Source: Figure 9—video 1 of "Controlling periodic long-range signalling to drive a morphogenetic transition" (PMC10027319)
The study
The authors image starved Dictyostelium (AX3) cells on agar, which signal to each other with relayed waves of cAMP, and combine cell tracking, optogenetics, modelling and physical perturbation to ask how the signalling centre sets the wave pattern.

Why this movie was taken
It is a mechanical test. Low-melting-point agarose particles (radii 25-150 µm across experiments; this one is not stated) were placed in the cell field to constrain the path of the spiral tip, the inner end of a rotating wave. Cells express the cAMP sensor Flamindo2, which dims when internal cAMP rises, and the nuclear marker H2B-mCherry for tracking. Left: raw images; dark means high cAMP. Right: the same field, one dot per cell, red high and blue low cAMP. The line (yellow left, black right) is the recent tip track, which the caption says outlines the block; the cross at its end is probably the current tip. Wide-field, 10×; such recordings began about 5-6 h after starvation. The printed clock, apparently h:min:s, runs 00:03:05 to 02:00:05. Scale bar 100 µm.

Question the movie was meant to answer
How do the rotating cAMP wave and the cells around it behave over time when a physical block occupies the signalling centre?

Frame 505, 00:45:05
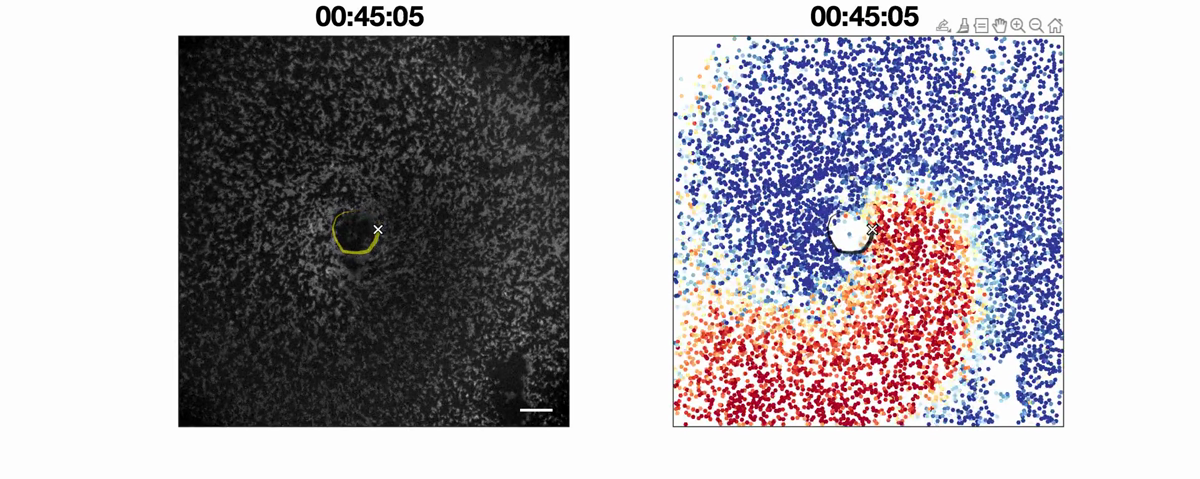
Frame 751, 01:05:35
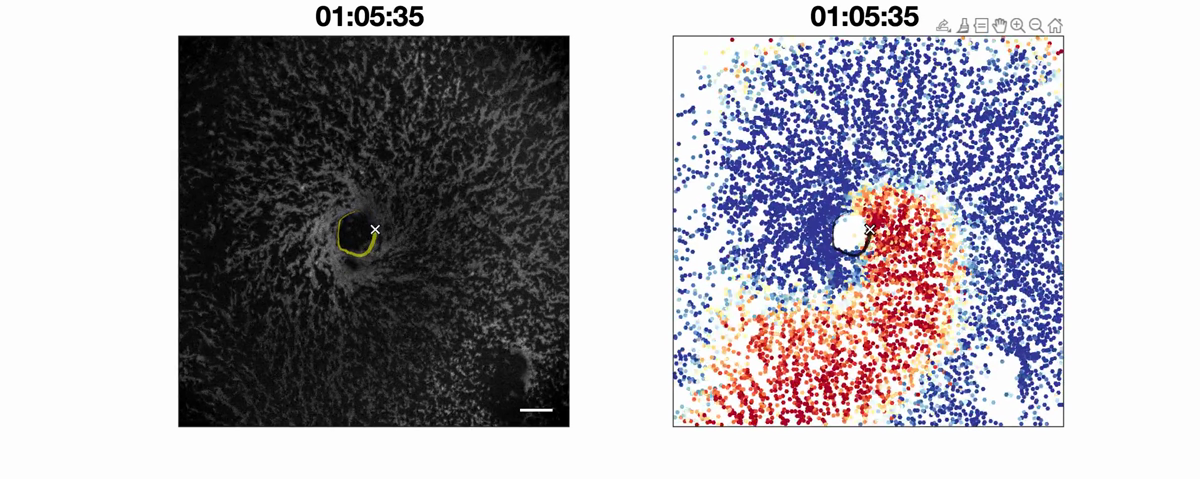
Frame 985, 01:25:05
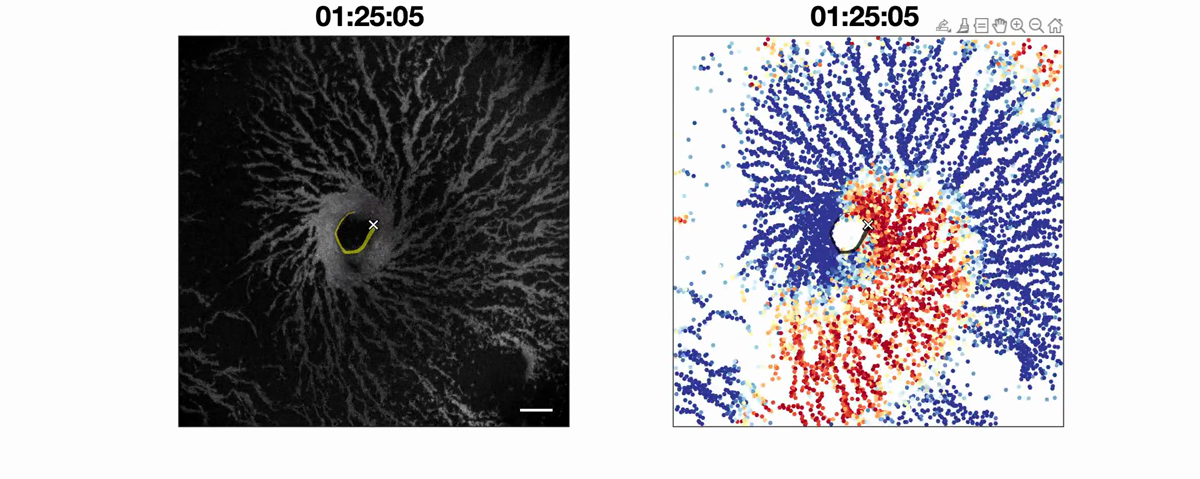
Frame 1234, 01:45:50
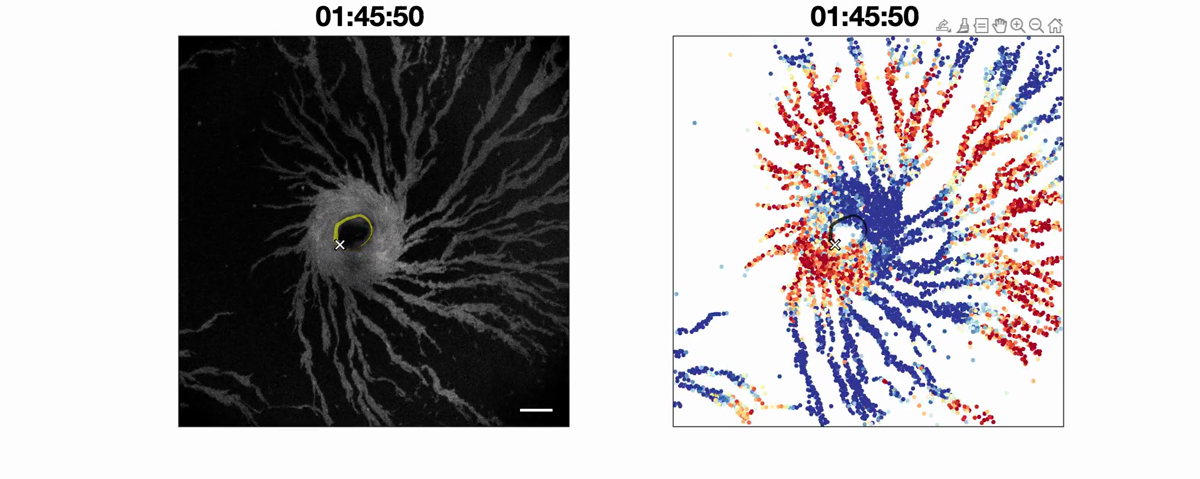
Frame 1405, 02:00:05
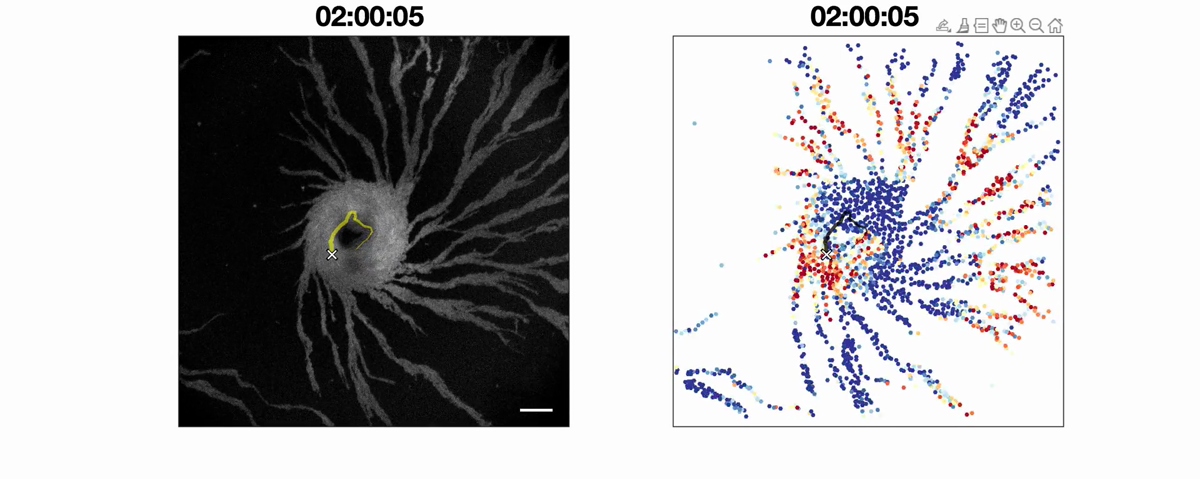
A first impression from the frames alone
A faster pacemaker fails to take over, perhaps because its border empties of cells. Seen: corner cells switch to waves entering from the field edge, at about 3.5-3.85 min against 3.65-4.0 min for the main spiral. The margin between the groups empties and the main aggregate keeps its own rhythm. Established: in a continuous excitable medium the faster source normally pushes the collision line into the slower territory. Inference: cells at the collision line are drawn to both sides, leaving bare ground that blocks relay and freezes the contest. Chemotaxis may therefore fix territory borders before the faster source wins.

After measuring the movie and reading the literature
Emptied border separates slow aggregate from faster neighbour
In one film, faster signalling waves from outside the picture took ground from a slower, block-pinned slime-mould aggregate; cells then left the border in both directions and the two rhythms ran separately, though whether the emptied border is what stopped the faster waves was not tested.

Untested first: whether emptying of the border caused the faster waves to stop. That needs a model with and without cell movement, a motility block that spares relay, or several borders with lasting period differences. None was available; this is one movie and one border.

The movie was made to show that a rotating cAMP wave pinned to an agarose block still speeds up. In its lower-left corner a second, faster rhythm enters from outside the field. For half an hour every region follows the pinned spiral (about 4.7 min). From about 35 min the left edge fires early and its waves turn to run inward. At 80-100 min three of three corner regions beat every 3.49-3.55 min and six of six main regions every 3.76-3.83 min; the corner finally gains a whole cycle. The first reader's observation is confirmed, though the takeover begins nearly half an hour earlier than stated.

The sequence partly fits the proposed logic. The collision line advanced about 260-340 µm into populated ground. Coverage beside it then fell from 0.32 at 56-60 min to zero by 88 min, as cells on either side moved apart. Afterwards nine corner waves arrived while the main rhythm stayed its own. A strand about one cell wide carried corner waves across the gap.

Three measurements count against a simple reading. In three of four strips the line paused about 12 minutes before the border thinned much, then advanced again during thinning. Corner waves had already slowed from about 430 to 300 µm/min before thinning began, and reached 150 during it. And of about six waves seen on the strand, two entered the tail of a main stream and none climbed it before the tail broke off. The invasion may therefore have been too slow to reach the core in any case, with clearing of the border only making the separation final.

In the wide-field movie, territories also empty along collision lines, in all four transects read, but neighbouring periods mostly converge there, which would stop the lines anyway. One border hints at an early freeze. The unusual ingredient here may be the block: Fig 9C shows larger blocks lagging control, which could keep the period difference alive; this is inferred.

The nearest paper opened models faster centres dominating slower ones. The source paper's searched passages and Fig 9 do not discuss the border. What remains new is one measured border where invasion, clearing and separation of rhythms follow in order, with the causal link open.

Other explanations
1. Too little time or too slow an invasion: the core would have survived without any gap. For: about 300 µm in 45 min, pauses before thinning in 3 of 4 strips, waves slowing before thinning, 0 of 6 strand waves climbing the stream. Against: it does not by itself explain the independent rhythms and full-cycle slip after 88 min. About 0.5 as the reason the main centre kept its ground.

2. Periods converge, so the line stops by itself. For: it fits TL-TM in Fig 1 video 1 (3.29/3.29, crease stops at 1401 µm). Against here: 0.2-0.3 min difference at 80-100 min, and 0.1-0.2 to 118 min. About 0.1.

3. Main cells refractory to faster waves. Against: the line advanced while cells were continuous. Not tested directly. About 0.05.

4. Display or detection artefact. Against: gap and streams are in the raw panel, and corner amplitude is undiminished. About 0.03.

5. Border emptied by ordinary inward aggregation or low starting density rather than by collision. For: the extreme left edge and upper-left were sparse from the start, and in y240-280 thinning overlaps collision. Against: x 40-100 px in y280-315 had ordinary coverage until about 56 min, and cells there parted in two directions. About 0.15 as a contributor.

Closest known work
Nearest opened: PMC6408547 (passages). Same: 'higher frequency centers dominate over the lower frequency ones', and average wave speed is lower over emptier ground; streams form once cells move. Differs: model only, and the passages read do not say that movement clears a border and ends the contest. What is left as new: one measured border where invasion, clearing and rhythm separation occur in sequence.

PMC4643012 (passages): target-spiral competition and territory size; no border clearing in the passages read.

PMC10027319 (source): takeover of a missed-beat centre; no border analysis found.

Not opened: Lee, Cox and Goldstein 1996 'Competing patterns of signaling activity' (seen only as a citation). Abstract openings only: PMC5874059, PMC2699541, PMC4938087 and PMC5396852. Classical territory work is largely outside this archive and may already state the idea.

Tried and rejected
- The first reader's refuter (line stationary before thinning, or thinning before collision) is partly met: in 3 of 4 strips the line paused about 12 min at ordinary or only slightly reduced coverage, then moved again; in 1 of 4 thinning overlaps the first collision. My earlier draft said neither held; that was too strong.
- 'Thinning slows the invader': weakened, because slowing from about 430 to 300 µm/min came before thinning. The predicted crease uses a slope from the same data and is not independent.
- Clean repeat in Fig 1 video 1: not obtained. Of the 4 border transects whose output was read, all 4 emptied near the collision line; TL-TM matches drift plus convergence (1847 to 1401 µm; kinematic sum about -480); ML-BL moved about 64 µm after 390 min against roughly 240 predicted, a hint of a freeze; MR-BR and TM-MR creases move back and forth and fit poorly (TM-MR: about 255 µm observed against about 640 predicted at 330-370 min). Four more transects were computed but their output was cut off.
- A script failed on syntax; the bottom-strip part of a check was cut off and partly replaced by a check. Left-to-right wave following after about 92 min jumps cycles in the gap and was not used.

